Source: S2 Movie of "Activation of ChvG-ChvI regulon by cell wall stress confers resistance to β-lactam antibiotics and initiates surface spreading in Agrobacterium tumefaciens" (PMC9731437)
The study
The authors work with the rod-shaped soil bacterium and plant pathogen Agrobacterium tumefaciens, which grows from one pole. They reduce the activity of PBP1a, the main enzyme that builds new cell wall at that pole, by genetic depletion or with an antibiotic, and test what the two-component signalling system ChvG-ChvI (sensor kinase ChvG, response regulator ChvI) does under these conditions.

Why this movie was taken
It follows cells that lack chvI (in-frame deletion) in the PBP1a depletion strain, where PBP1a is made only when the inducer IPTG is present. Cells were washed to remove the inducer and spotted immediately on an ATGN minimal-medium agarose pad, so depletion starts about when filming starts. Single panel, greyscale transmitted light without a fluorescent marker (it looks like DIC, but the caption does not name the mode). One image every 5 min; the caption gives 200 frames, the file has 203, so roughly 17 h. No clock is printed. Scale bar 5 µm, shown in the first frame but not in the last.

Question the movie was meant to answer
What happens to the growth, division and shape of individual cells lacking chvI over time after the PBP1a inducer is removed?

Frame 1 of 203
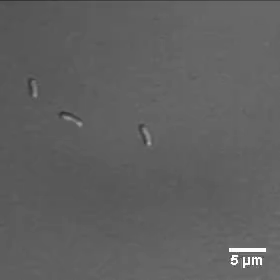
Three separate *Agrobacterium tumefaciens* cells begin the experiment as ordinary short rods, about 2.5 to 3.5 µm long and just under 1 µm wide, with no bulge or branch. The longest is slightly curved and narrows a little toward one end, about two-thirds of the way along, but it has no clear septum. Their shape depends on the peptidoglycan wall, which holds the envelope against turgor. In this species, earlier work shows that new wall is added mainly at one pole, the new pole made by the last division, and that synthesis then moves to midcell to build the septum. PBP1a, which both polymerises glycan strands and crosslinks them, does most of the polar work (PMC8546619).

The inducer has just been washed out, so no new PBP1a should be made, but enzyme already in the envelope should persist until growth and turnover dilute it. The normal outlines fit that: these walls were built while PBP1a was present. Which pole is growing cannot be told from a single unlabelled image.

These cells also lack ChvI, the regulator through which the sensor ChvG changes gene expression, in other work in response to acid and envelope stress. The test is whether cells losing their main polar wall synthase can still elongate, divide and keep their shape without that response.

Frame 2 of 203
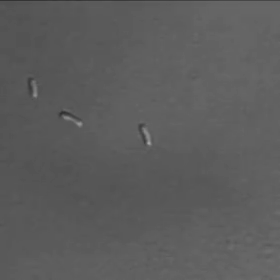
The three cells show no measurable growth, bending or constriction over these 5 minutes, and all keep their place and rod shape. That is expected whether or not they are growing: *Agrobacterium* in minimal medium typically takes a few hours to double, so a 3 µm rod would add well under 0.1 µm in this time, too little to resolve here. The stillness therefore cannot separate slow polar growth from a lag after washing and transfer to the pad.

It does show that the cells tolerate the transfer itself, since none has lysed, swollen or shrunk, so the envelope is still holding turgor. PBP1a made before the wash is probably still nearly at its starting level, because almost no growth has occurred to dilute it. Any effect of losing the enzyme, or of lacking ChvI while it is lost, should come later.

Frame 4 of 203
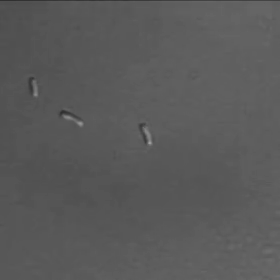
The longest cell and its far neighbour may already be adding a little wall 15 minutes into filming: each is roughly 3% longer than at the start, while the shortest cell has not changed. That is about the limit of what can be resolved, so it is a hint of growth on leftover PBP1a, not yet proof. All three keep their width, and the slight common shift of the cells is drift of the field, not motility.

The longest, curved cell looks slightly narrower toward one end, where a division site could be forming. The narrowing was already there in the first images and has not deepened, so I would not call it a constriction yet. If it does deepen, this cell was probably already late in its cycle when the inducer was removed, and its division would say little about depletion. The absence of ChvI has no visible consequence at this stage.

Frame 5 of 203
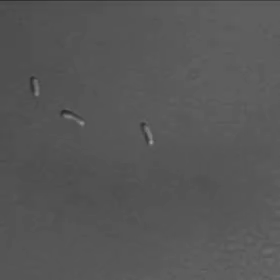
The three cells have not divided or changed shape by 20 minutes, and nothing measurable happens in these 5 minutes. Compared with the start, the longest cell and its far neighbour are now about 3 to 4% longer and the shortest cell is unchanged. Wall synthesis has therefore probably continued in at least two cells, which is expected while PBP1a made before the wash is still in the envelope. It says nothing yet about whether the pole can work without new PBP1a, or about the lack of ChvI. The small shift of all three together is again field drift.

The narrowing near one end of the longest cell is still present but not deeper. Its persistence makes flicker unlikely, but its place, well off midcell, is a poor fit for a normal septum, which in *Agrobacterium* usually forms closer to the middle. The cell's curvature, combined with the one-sided shading of this contrast, could also produce it. The bright rounded tip on the cell beyond the longest one resembles the bright tip of the longest cell and faces the same way, so I would not call it polar swelling.

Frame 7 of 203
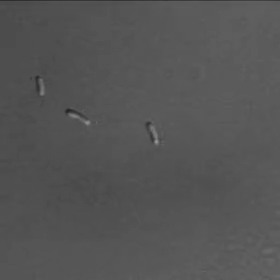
The longest cell is elongating: at 30 minutes it is about 5% longer than 10 minutes ago and about 9% longer than at the start. Its far neighbour has gained about 5% in all, while the shortest cell has not changed. Because the three share the same focus and drift, the constant length of the shortest cell makes a focus effect a poor explanation for the gains of the other two. They are most likely building wall with PBP1a made before the wash. There is no division, bulge or branch, and the common sideways shift is still drift.

The rounded tip on the cell beyond the longest one persists through this interval without enlarging. It is weak evidence for polar swelling: the longest cell has a similar bright tip, and both tips face the same way, as one-sided optical shading would produce. Real swelling from a weakened growing pole should widen over time. The off-centre narrowing in the longest cell has not deepened either, which argues against an actively closing septum. No effect of losing PBP1a or lacking ChvI can be read yet.

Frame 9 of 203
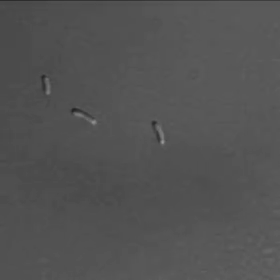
Two of the three cells keep elongating at 40 minutes and all keep their rod shape, so wall is being added without weakening the envelope. The longest cell is now about 12% and its far neighbour about 10% longer than at the start, while the shortest has not grown. This is the pace expected of *Agrobacterium* doubling in a few hours, so leftover PBP1a still seems to support ordinary growth. In the neighbour, most of the added length appears at the end facing away from the longest cell, a first hint of growth from one pole. In the longest cell the growing pole is not yet clear.

The rounded tip of the neighbour has not widened and now blends more smoothly into the cell body, which weakens the idea of polar swelling and favours focus or one-sided shading. The off-centre narrowing in the longest cell has not deepened, so it may be a taper or an effect of curvature and not a closing septum. Nothing here can yet be attributed to PBP1a loss or missing ChvI.

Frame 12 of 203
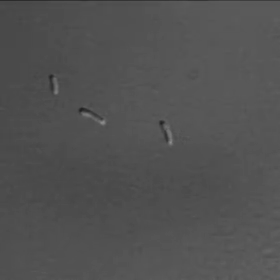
The longest cell is clearly elongating, so it is still adding wall, most likely with PBP1a made before the wash. By 55 minutes it is about 6% longer than 15 minutes earlier and nearly 20% longer than at the start. The neighbour on the far side has gained at least 10% in all. These rates fit a doubling time of roughly three to four hours, so there is no sign yet that synthesis is limited by falling PBP1a or by the lack of ChvI.

Drift moves the whole field, but the shortest cell does not lengthen and can serve as a fixed mark. Against it, over these 15 minutes the longest cell advances at its end toward the far neighbour, while its other end stays put. That is what growth from a single pole would give.

The shortest cell shows no growth at all. It may be in lag after the transfer, or damaged. The bright tips have not widened and the taper in the longest cell has not deepened, so neither polar swelling nor septation is supported.

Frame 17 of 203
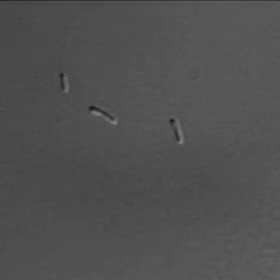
Two cells are growing from one pole. The longest cell gains about 7% in these 25 minutes and its far neighbour about as much. Measured against the shortest cell, which does not grow, the added length appears at only one end of each: the pole facing away from the shortest cell moves outward, while the opposite pole hardly moves. This is the unipolar elongation known in *Agrobacterium*, here still working 80 minutes after the wash in cells without ChvI.

The longest cell has now lengthened by about a quarter, a pace that would double it in about four hours. PBP1a carried over from before the wash would therefore have been diluted only modestly, unless it is also degraded, and could still supply polar growth. Other synthases may contribute, but the movie cannot separate them.

Width stays about constant, with no polar swelling or deepening constriction. The added wall is going into length. The shortest cell still does not lengthen, which could be lag, arrest or loss of viability.

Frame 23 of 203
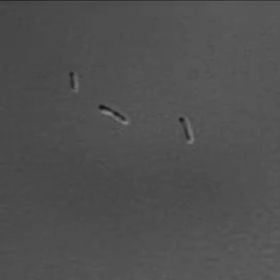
The longest cell keeps elongating and may be starting to shift wall synthesis toward division. It gains roughly another 5% in these 30 minutes, a pace much like before, so PBP1a loss has not visibly slowed it by 110 minutes. Over the last few images a slight waist appears near its middle, where the dark edge is becoming interrupted. This site suits an *Agrobacterium* septum better than the taper near one end noted earlier. If it is an early constriction, the septal machinery is still being placed with PBP1a falling and ChvI absent, but the cell's bend under one-sided shading could give a similar notch, so it must deepen to count.

The neighbour on the far side gains a few percent, consistent with continued slow growth. The shortest cell's change is still within error. Neither widens or bulges at a pole, so any new wall is still going into length, and no defect can yet be assigned to depletion or missing ChvI.

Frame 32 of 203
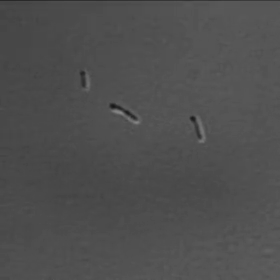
Polar elongation is stopping in the two cells that had been growing. Over these 45 minutes the longest cell and its far neighbour each gain only about 1 to 2%, where the earlier pace would have given about 10%, and the shortest cell still has not grown. The longest cell is now about 37% longer than at the start and the neighbour about 26%. Growth on that scale dilutes PBP1a to roughly three-quarters of its starting level, so dilution alone is unlikely to have removed it. Turnover of the enzyme, or a different limit on growth, would be needed as well.

The slight waist in the longest cell persists at midcell by 155 minutes without deepening. It lies about 2 µm from the pole that has not grown. Since polar growth in *Agrobacterium* normally ends before the septum is built, a switch toward division could contribute to this cell's slowdown, but the neighbour slows as well and shows no waist.

All three cells show a slightly rounder, darker tip on the same shaded side. That shared direction favours optics over polar swelling. The cells remain intact rods.

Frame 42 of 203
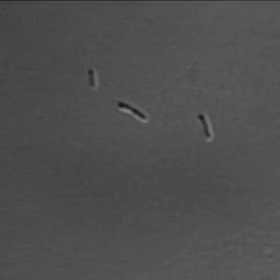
Growth has stopped in all three cells by 205 minutes. None lengthens measurably over these 50 minutes, and none divides. Two of them had elongated at an ordinary pace for nearly two hours, so this is an arrest of cells that were growing on this pad and not simply a failure to start. The shortest never began.

The two cells stopped at different lengths but at about the same time, and before either had doubled. In other work, *Agrobacterium* depleted of PBP1a but with ChvI keeps its growth rate for about three generations after inducer removal and only then slows (PMC8546619). Arrest within the first generation is therefore earlier than falling PBP1a alone would predict, which points to the missing ChvI or to conditions on the pad. The movie has no inducer-fed cells to separate these.

The darker tips are less rounded now, which further weakens polar swelling. The break in the longest cell's dark edge near midcell persists without deepening. With rod width kept and no lysis, the existing wall still holds turgor.

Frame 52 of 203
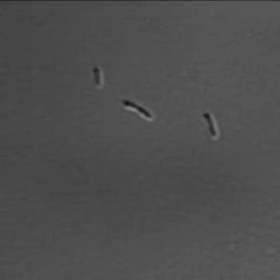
All three cells remain arrested at 255 minutes. None lengthens measurably over these 50 minutes. The two that had elongated differ in length, and probably in cell-cycle stage, so their shared stop points to a common cause and not to one cell pausing before division.

Loss of polar synthesis as PBP1a disappears would fit, made worse if cells without ChvI cannot adjust gene expression to wall stress. A need for ChvI on this medium regardless of PBP1a is another possibility: in *Caulobacter*, mutants lacking this system grow poorly in minimal medium because they tolerate osmotic imbalance badly (PMC9731502). Pad conditions turning unfavourable would look the same. Cells that are not growing do not dilute the enzyme they already have, so PBP1a would now fall only by turnover.

The cells keep their width and strong contrast, so they have not visibly lysed, though this cannot show that they are metabolically active. The midcell break in the longest cell's dark edge remains without deepening, so there is still no evidence of a closing septum.

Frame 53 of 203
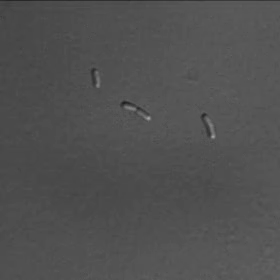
The longest cell has probably begun to divide: a narrow dark line now crosses it almost exactly at midcell, with a notch in its outline, splitting it into two halves of about 2 µm each. All three cells change contrast together within 5 minutes, which is a focus shift, so the constriction was probably there already and only now shows clearly. It sits at the same place as the faint waist seen before.

A midcell site is where *Agrobacterium* normally septates, so this cell probably placed its division machinery correctly without ChvI, possibly before much PBP1a was lost. One half includes most of the length added since filming began, so polar growth before the arrest helped bring this site to midcell. Separation of the daughters cannot be seen yet.

The neighbours show no such line and remain smooth rods. All three look slightly shorter because the blurred halo has gone, but the distance between their tips is the same as before the focus shift, so the arrest is not an effect of blur. Bright tips appear on the same side of every cell, so they do not indicate polar swelling.

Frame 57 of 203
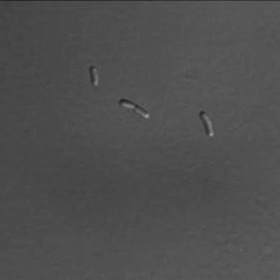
The longest cell holds a stable midcell constriction through these 20 minutes, which supports division as the reading. The dark line and notch stay at the same site in every image up to 280 minutes under steady focus, so they are a real feature of the cell and not a passing blur. The two halves remain joined, without a visible gap or a clearly deeper notch, so daughter separation is either slow or paused.

If the faint waist I noticed at 110 minutes was the start of this site, the cell has been constricting for nearly three hours. That would be slow even for minimal medium, and could reflect limited septal wall synthesis or cell separation, or just poor growth on the pad. Defocus in between leaves that start time uncertain.

The two neighbours remain smooth rods, with any length gain within error. No cell bulges, branches or lyses, so no defect can yet be tied to PBP1a loss or missing ChvI.

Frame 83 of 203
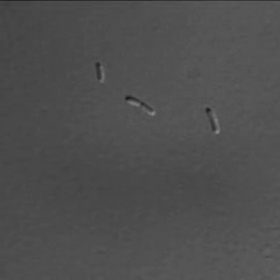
Growth and division are arrested in all three cells. Over these 130 minutes, to 410 minutes, none lengthens beyond the few-percent error of placing its ends, although a doubling time of a few hours should have made growth obvious.

The longest cell keeps its midcell constriction, but the notch does not deepen and the halves do not separate. It therefore probably started division and then stopped, as if septal wall synthesis or daughter separation had stalled along with elongation. That is broader than loss of PBP1a alone would suggest, because in other work cells depleted of PBP1a lose polar synthesis but keep building wall at the septum (PMC8546619).

Failing wall synthesis without a ChvI response could explain both arrests. However, non-growing cells do not dilute their PBP1a, so this would require enzyme turnover, and a general arrest on the pad remains possible. The cells keep their width and strong contrast, with no bulging, branching or lysis, so arrest has not visibly broken the existing wall.

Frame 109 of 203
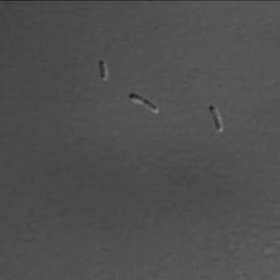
All three cells remain arrested from 410 to 540 minutes. None changes length or width beyond measurement error, and the longest stays joined across its midcell constriction. Its notch looks slightly softer, but a small focus change could cause that, so it shows neither progress nor reversal of division.

Two of these cells have now gone more than six hours without growth after elongating normally at first, so a lag after washing does not explain them; for the shortest, which never grew, even a long lag is becoming unlikely. A lasting shutdown is more plausible, with cells losing PBP1a and unable to use ChvI to adjust to the stress, but deteriorating pad conditions or loss of viability would look the same.

The cells do not swell or burst, which suggests that wall cutting is not outrunning wall synthesis: both are probably low, leaving the old wall able to hold its shape. Retained shape and contrast do not prove the cells are alive, since a dead cell can keep its wall as an intact shell.

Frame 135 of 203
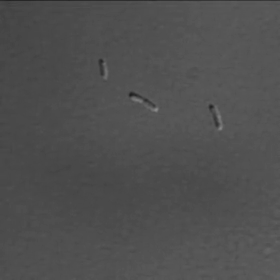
All three cells stay arrested from 540 to 670 minutes. None lengthens, widens, bulges or lyses beyond measurement error, and the longest keeps its midcell constriction with no clear deepening or separation of the halves.

The unchanged width helps narrow down what kind of arrest this is. If only polar wall synthesis had failed while the cells kept making protein and membrane, the extra material would be expected to widen or swell them. In other work, PBP1a depletion in *Agrobacterium* that still has ChvI makes cells lose polar synthesis and become shorter and wider over successive divisions (PMC8546619). Here the cells seem to have stopped increasing in volume altogether, so failed polar synthesis is unlikely to be the whole explanation.

One possibility is that cells without ChvI cannot sustain growth once PBP1a falls. A pad that no longer supports growth, or dead cells with intact walls, would give the same picture, and these frames cannot separate them.

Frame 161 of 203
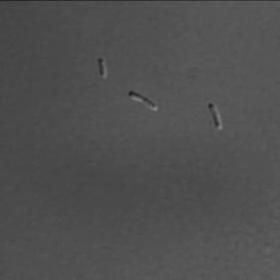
All three cells remain arrested from 670 to 800 minutes, and none resumes growth. Their lengths and widths stay within measurement error, and no pole or midcell swells. The longest cell is still joined across its midcell constriction. Its dark edge looks slightly more continuous there, but a small loss of sharpness could explain that, so division has neither advanced nor clearly reversed.

After more than 13 hours, there is no sign that leaky PBP1a expression or another wall synthase has restored growth in these cells. That fits cells without ChvI being unable to adapt once PBP1a falls, although death or an unsupportive pad would also prevent recovery.

The cells keep much of their contrast, so they probably have not emptied their cytoplasm through a burst wall. The arrest therefore looks non-lytic so far, but whether it is reversible cannot be judged without restoring the inducer or testing viability.

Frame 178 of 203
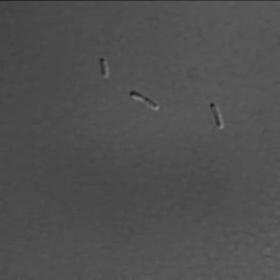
All three cells remain arrested from 800 to 885 minutes. Their lengths and widths match the earlier ones within measurement error, and their small common shift is field drift. The longest cell still shows its midcell interruption and its halves stay joined, so the slightly more continuous edge at 800 minutes was not division reversing.

The stability adds a little to the picture of the wall. Over nearly 15 hours no cell bulges, bursts or fades abruptly, so wall-cutting enzymes have not visibly opened the old peptidoglycan, even if little new wall is being made. Cells without ChvI therefore appear to fail here by ceasing to grow, not by losing shape or lysing. Whether they are starved of PBP1a activity, shut down by a wider envelope problem, or already dead inside intact walls cannot be told from outline and contrast alone, and three cells are too few to generalise from.

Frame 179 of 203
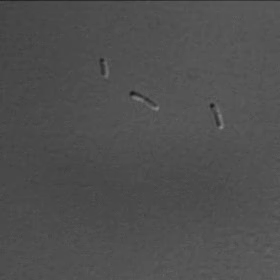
The three cells do not visibly change between 885 and 890 minutes. Each keeps its length, width and place, and the longest stays joined across its midcell constriction.

Five minutes is too short to test for slow growth, but it would be enough to catch a burst cell, because turgor is lost within seconds to minutes when the wall is breached. None has lost its outline or contrast, so this interval adds only that the arrest remains non-lytic. It does not help decide between cells halted by falling PBP1a without a ChvI response, cells on an unsupportive pad, and cells already dead inside intact walls.

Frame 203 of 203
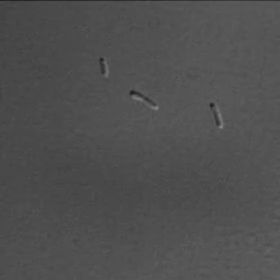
The three cells finish the movie still arrested. From 890 to 1,010 minutes none lengthens, widens, bulges or lyses, and their only movement is a small shared drift. The longest remains a single unit, with the same faint interruption at midcell. It is still about a third longer than when filming began and its far neighbour about a quarter longer, so the wall they added early has been kept, but nothing has been added since. The constriction never visibly advanced, so it may have stalled early or have been partly formed before the wash.

In nearly 17 hours, no cell completes a division, and the two that elongate stop within about two and a half hours. Without ChvI, these cells fail to proliferate after inducer removal while keeping their rod shape, as expected if synthesis of cell material and wall cutting are both low. ChvI is probably needed to keep growing as PBP1a falls. Inducer-fed cells lacking ChvI, on a matching pad, would be needed to show that the arrest depends on PBP1a loss. Viability after the arrest is also unknown.

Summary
*Agrobacterium* normally lengthens by adding wall at one pole, largely through PBP1a, then builds a septum near midcell. The three cells here lack ChvI and start as 2.5 to 3.5 µm rods just after inducer removal. Measured tip to tip, the longest cell lengthens by about 37% (2.9 to 3.9 µm) and its far neighbour by about 25% (2.6 to 3.2 µm), nearly all in the first 110 minutes, while the shortest does not grow at all. The early pace corresponds to a doubling time of about four hours, and most of the new length appears at one pole of each growing cell. Leftover PBP1a probably supported it.

Between about 110 and 155 minutes both cells stop, and nothing grows from then to 1,010 minutes. The longest cell shows a faint waist from roughly 80 to 110 minutes and a clear midcell constriction at 260 minutes, but never divides. No cell bulges, branches, clearly widens or visibly lyses. Wall synthesis, wall cutting and overall growth may therefore all have fallen together, leaving the old wall to preserve shape, but viability is unknown.

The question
After inducer removal, individual cells lacking ChvI elongate from one pole for at most about two and a half hours, then stop growing. None completes a division, and all remain rods without swelling or obvious lysis. Frames 1, 9 and 23 show the early lengthening, frames 32 to 203 the arrest, and frames 53, 57 and 109 the constriction that does not progress.

The study's companion movie of PBP1a depletion, whose caption names no chvI deletion, looks very different. Over about 6 hours on ATGN pads its cells divide repeatedly, total cell area rises about fourfold, and the descendants become short and rounded; only a few founders stay arrested or fade. Published work likewise finds growth maintained for about three generations after PBP1a inducer removal (PMC8546619). The arrest here, before one doubling, therefore fits a need for ChvI. The comparison is across separate pads, and the movie includes no inducer-fed cells lacking ChvI and no viability test. It cannot show whether the arrest requires PBP1a loss, or whether cells without ChvI would stop on this medium anyway, as related *Caulobacter* mutants do poorly in minimal medium (PMC9731502).

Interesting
1. Early growth differs between cells: the longest gains most and the shortest none, yet the two growing cells stop at about the same time. A shared signal or threshold could set the stop, while cell-cycle stage or damage at transfer might explain the cell that never grew. Confidence is high in the lengths, low in the cause with three cells. Tagged PBP1a and fluorescent D-amino acid labelling in many cells of known age could test this.

2. The longest cell's midcell constriction lies about 2 µm from its non-growing pole, the same distance as the off-centre narrowing present at the start. Polar growth on the far side may have brought one pre-existing site to midcell, where septation then stalled; alternatively the early narrowing was a separate effect of curvature. Confidence is fairly high that the constriction is real, moderate that it is a septum, low that the two features are one. FtsZ, membrane and new-wall labels would distinguish these.

3. Growth stops without swelling, whereas the companion cells keep growing and lose their rod shape. This suggests that volume increase shuts down along with wall synthesis. It could be a reversible arrest or death inside an intact wall. Cells that fade in the companion movie lose most of their contrast, which these cells do not. Confidence is high in the retained shape, low in the cause. Restoring IPTG on the pad, with viability dyes and a protein-synthesis reporter, would test it.

